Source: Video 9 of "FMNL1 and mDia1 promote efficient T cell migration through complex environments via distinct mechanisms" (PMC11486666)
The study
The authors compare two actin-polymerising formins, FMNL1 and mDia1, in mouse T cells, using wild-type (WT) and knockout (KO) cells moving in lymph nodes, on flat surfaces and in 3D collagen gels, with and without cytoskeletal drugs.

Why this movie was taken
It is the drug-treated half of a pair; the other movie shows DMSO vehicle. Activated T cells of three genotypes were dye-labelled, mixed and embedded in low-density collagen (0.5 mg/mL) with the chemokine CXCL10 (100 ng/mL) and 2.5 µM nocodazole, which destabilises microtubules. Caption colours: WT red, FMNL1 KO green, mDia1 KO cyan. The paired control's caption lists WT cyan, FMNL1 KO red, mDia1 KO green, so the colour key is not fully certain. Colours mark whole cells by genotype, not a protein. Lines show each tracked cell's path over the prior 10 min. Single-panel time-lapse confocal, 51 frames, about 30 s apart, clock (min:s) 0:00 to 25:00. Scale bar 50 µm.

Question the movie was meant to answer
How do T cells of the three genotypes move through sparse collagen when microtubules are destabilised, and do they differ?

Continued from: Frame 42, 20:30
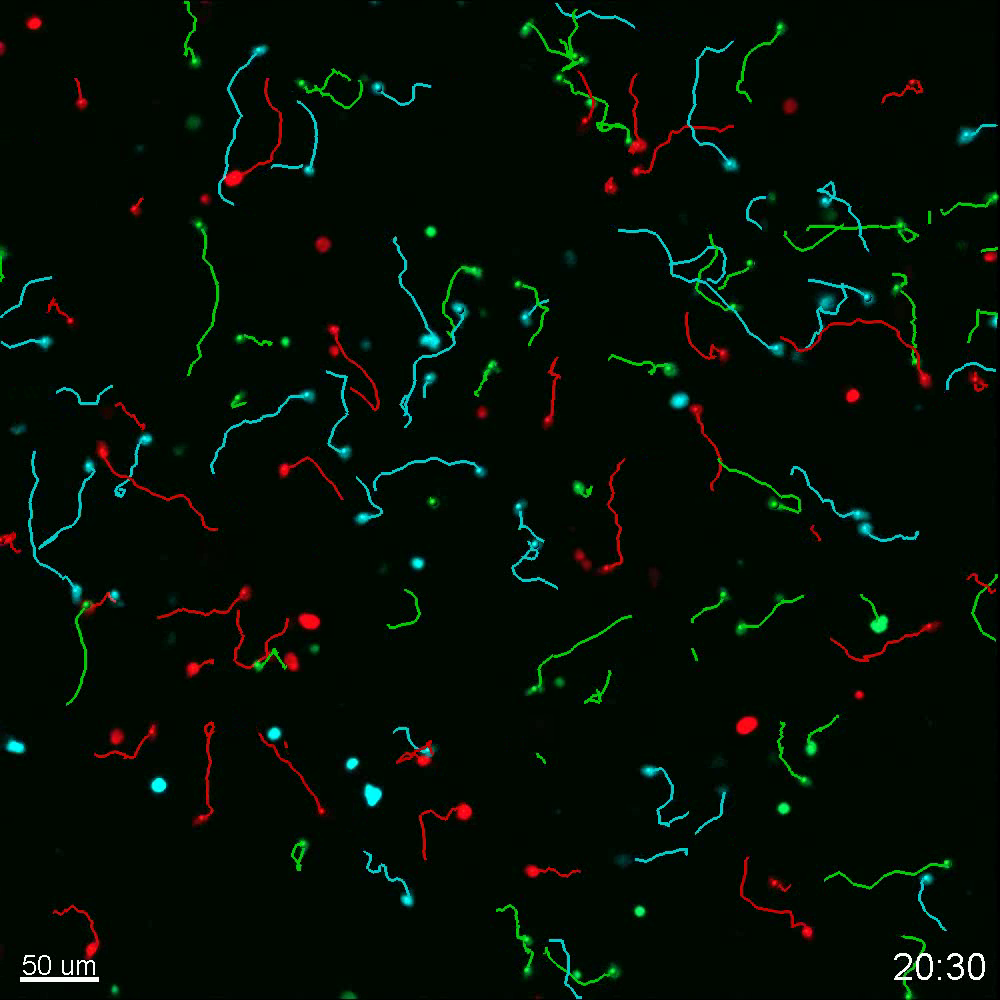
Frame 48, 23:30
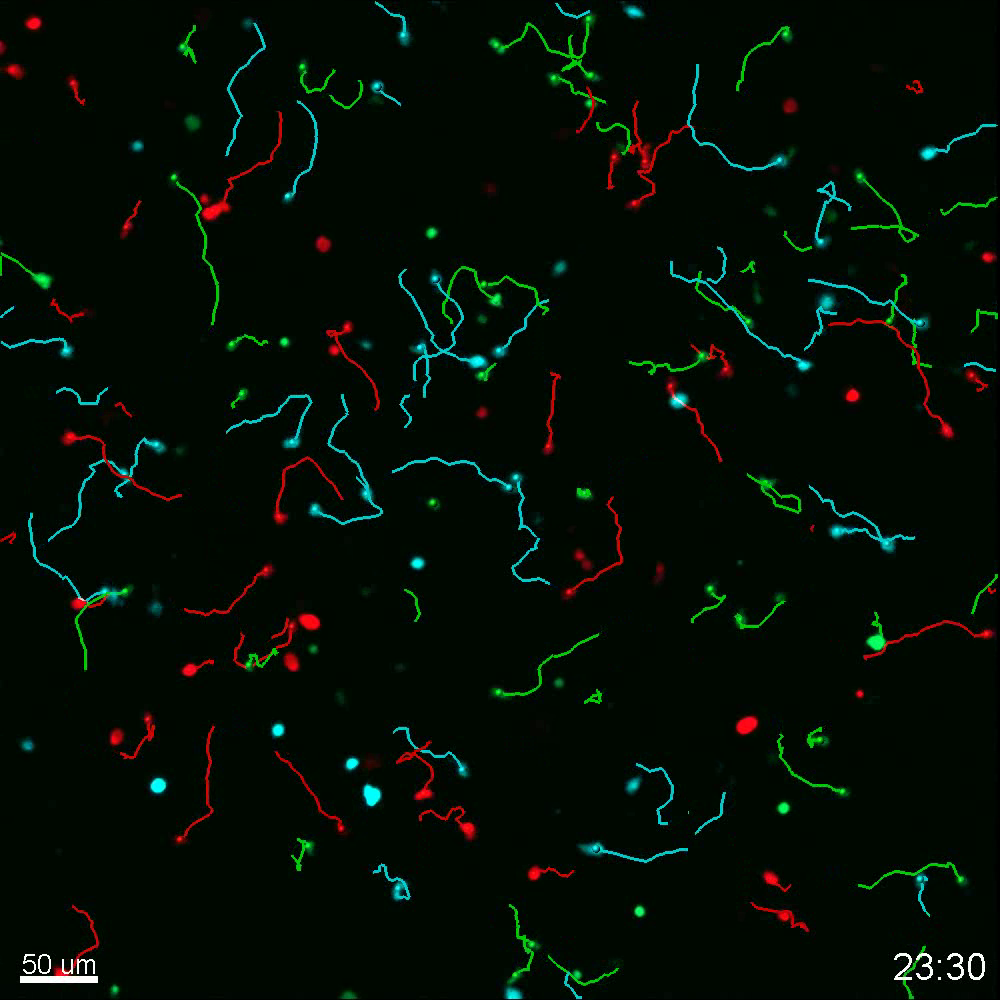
The T cells of all three genotypes still crawl after 23 min with nocodazole present. Two WT-captioned cells cover about 35 µm in 3 min (roughly 12 µm/min), an FMNL1 KO-captioned cell leaves a small loop at similar speed, and the quickest mDia1 KO-captioned cell covers about 38 µm, so the best individuals again overlap.

The converging mDia1 KO-captioned cells pass each other and end about 35 µm apart, each keeping its original heading; contact did not arrest or repel them. A WT-captioned cell overlaps a fixed, round mDia1 KO-captioned cell for about 1 min, then emerges beyond it without displacing it. It may have crawled over its neighbour or been at another depth. A large WT-captioned cell becomes lobed as it reaches a stationary neighbour, probably deforming at a tight spot.

Turning remains intrinsic or matrix-guided: an mDia1 KO-captioned cell bends sharply in open gel and runs about 30 µm. Many round cells of every population remain fixed. Between half and 70% of each population moves, and moving mDia1 KO-captioned cells are still the quickest on average, though less clearly so here.

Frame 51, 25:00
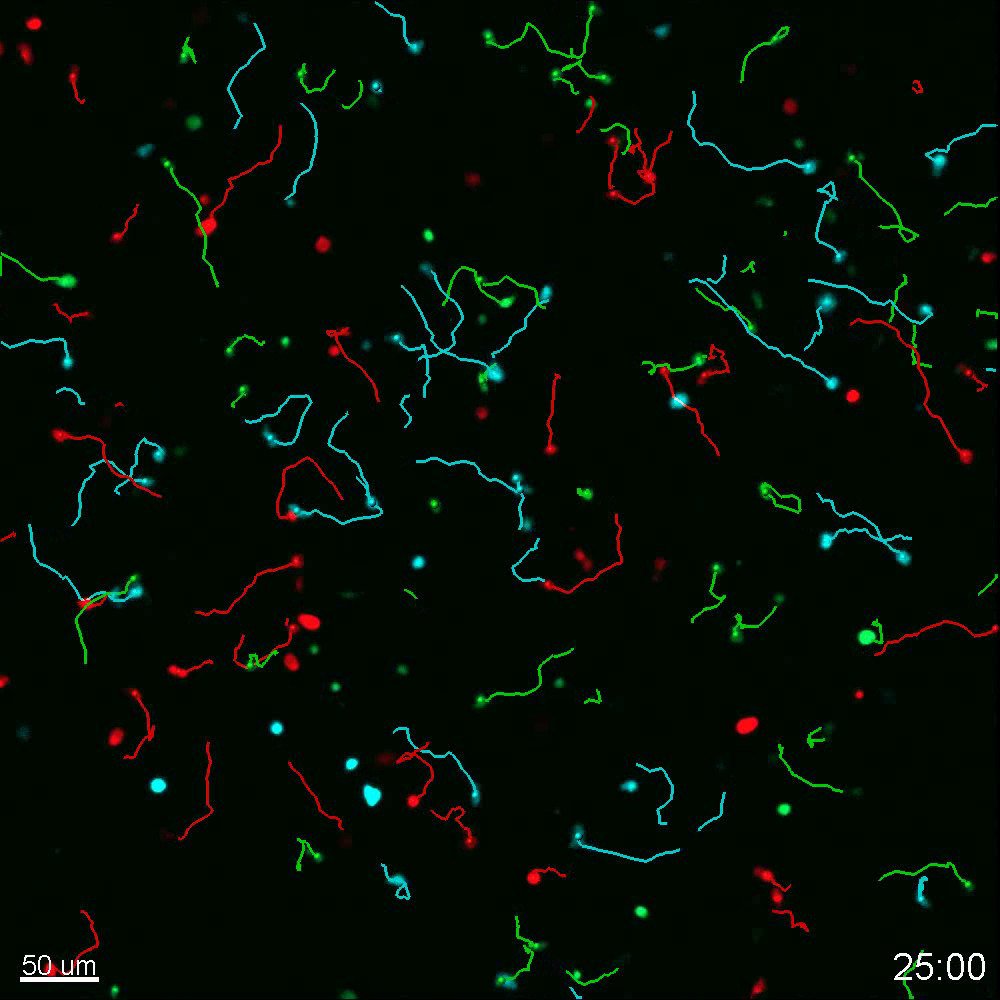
To the end of the 25 min, the T cells sustain amoeboid crawling with nocodazole present: WT-captioned and mDia1 KO-captioned cells each cover about 20 µm in 1.5 min (13-14 µm/min), and an FMNL1 KO-captioned cell about 15 µm. Moving cells are no slower than in the paired vehicle movie. If the drug acted fully, intact microtubules are not needed for this motility; in human cytotoxic T cells in collagen, nocodazole raises speed, while latrunculin or blebbistatin nearly abolishes it (PMC8416057).

The large WT-captioned cell that was lobed beside a stationary neighbour rounds up and moves on about 10 µm, so its deformation was reversible, as expected for passage through a tight spot. A WT-captioned cell turns sharply and meets an oncoming mDia1 KO-captioned cell; they overlap at the end, outcome unseen. Another mDia1 KO-captioned cell curls back on its own path, probably by steering its existing front.

Fixed round cells persist in every population. Over the whole movie, 75-86% of the longer-followed cells moved and paths were equally straight. The consistent difference is typical speed: moving mDia1 KO-captioned cells had a median near 6.5 µm/min, the others about 4.8. The colour key still prevents naming the genotype.

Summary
These activated T cells crawl through sparse collagen, probably by pairing actin-driven protrusion at the front with myosin II contraction at the rear. CXCL10 is mixed into the gel and headings show no clear common direction, so each cell appears to choose its own. By 3:30 cells of all three genotypes were moving with nocodazole present, the fastest at about 10-13 µm/min, and they still reached 13-14 µm/min at 25:00, with no overall decline. Movement was intermittent: a cell that had shuffled in place set off after about 7:30, a running cell stalled by 13:00, and others looped, doubled back or left their loops. From 16:30 onward, touching or crossing cells mostly slid past each other and kept moving. Throughout, a subset in every population stayed round and fixed, which rules out gel drift as the cause of movement. Moving cells were no slower than in the vehicle movie and their paths no more tortuous. If the drug acted fully, intact microtubules are not required for fast amoeboid crawling here; neither microtubules nor actin was imaged.

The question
This movie answers it partly. T cells of all three genotypes crawl rapidly and repeatedly change direction in nocodazole, so loss of neither formin abolishes motility. The best individuals overlap, at about 13-15 µm/min (15:30, 18:00, 20:30). Typical speed does not: moving cells captioned mDia1 KO have a median near 6.5 µm/min, against about 4.8 for those captioned WT or FMNL1 KO. They also pause less, and the lead lasts to the end. The fraction moving (75-86% of longer-followed cells) and path straightness (about 0.7) are similar, so neither explains it. In the paired vehicle movie the population in the same colour also leads (about 6.1 against 3.5-3.9 µm/min), so nocodazole does not create the difference. The captions call that colour WT there and mDia1 KO here, so I cannot assign it to a genotype. With one field per condition, small drug effects cannot be judged.

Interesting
First, the population in the fastest colour here also leads in the other sparse and dense collagen movies of this study that I compared, although captions give it different genotypes. Its lead in this movie is clear, but the cause could be genotype, caption error, or the tracking dye and channel. Swapping dyes between genotypes in repeat gels would separate these.

Second, fast crawling survives nocodazole. In T cells on ICAM-1 the drug spares speed but causes frequent turning (PMC2808253), whereas in human cytotoxic T cells in collagen it raises velocity and alters persistence only in dense gel (PMC8416057). This pair looks more like the collagen result: no added tortuosity, and speed the same or slightly higher. Loops therefore need no drug effect. Imaging tubulin, F-actin and myosin with collagen, over several fields, would test whether confinement stabilises polarity.

Third, fixed round cells coexist with fast neighbours, and many carry no path. They could be dying, unpolarised or over-contracted, and analysis limited to displayed tracks might miss them. Viability dye, CXCR3 staining and ROCK inhibition would separate these options.

Fourth, cells meeting head-on usually pass without arrest or repulsion. Weak contact inhibition is possible, but cells visibly rise into and sink out of the imaged depth, so some may pass at different levels. Deeper, finely spaced z-stacks with fibre imaging would test it.

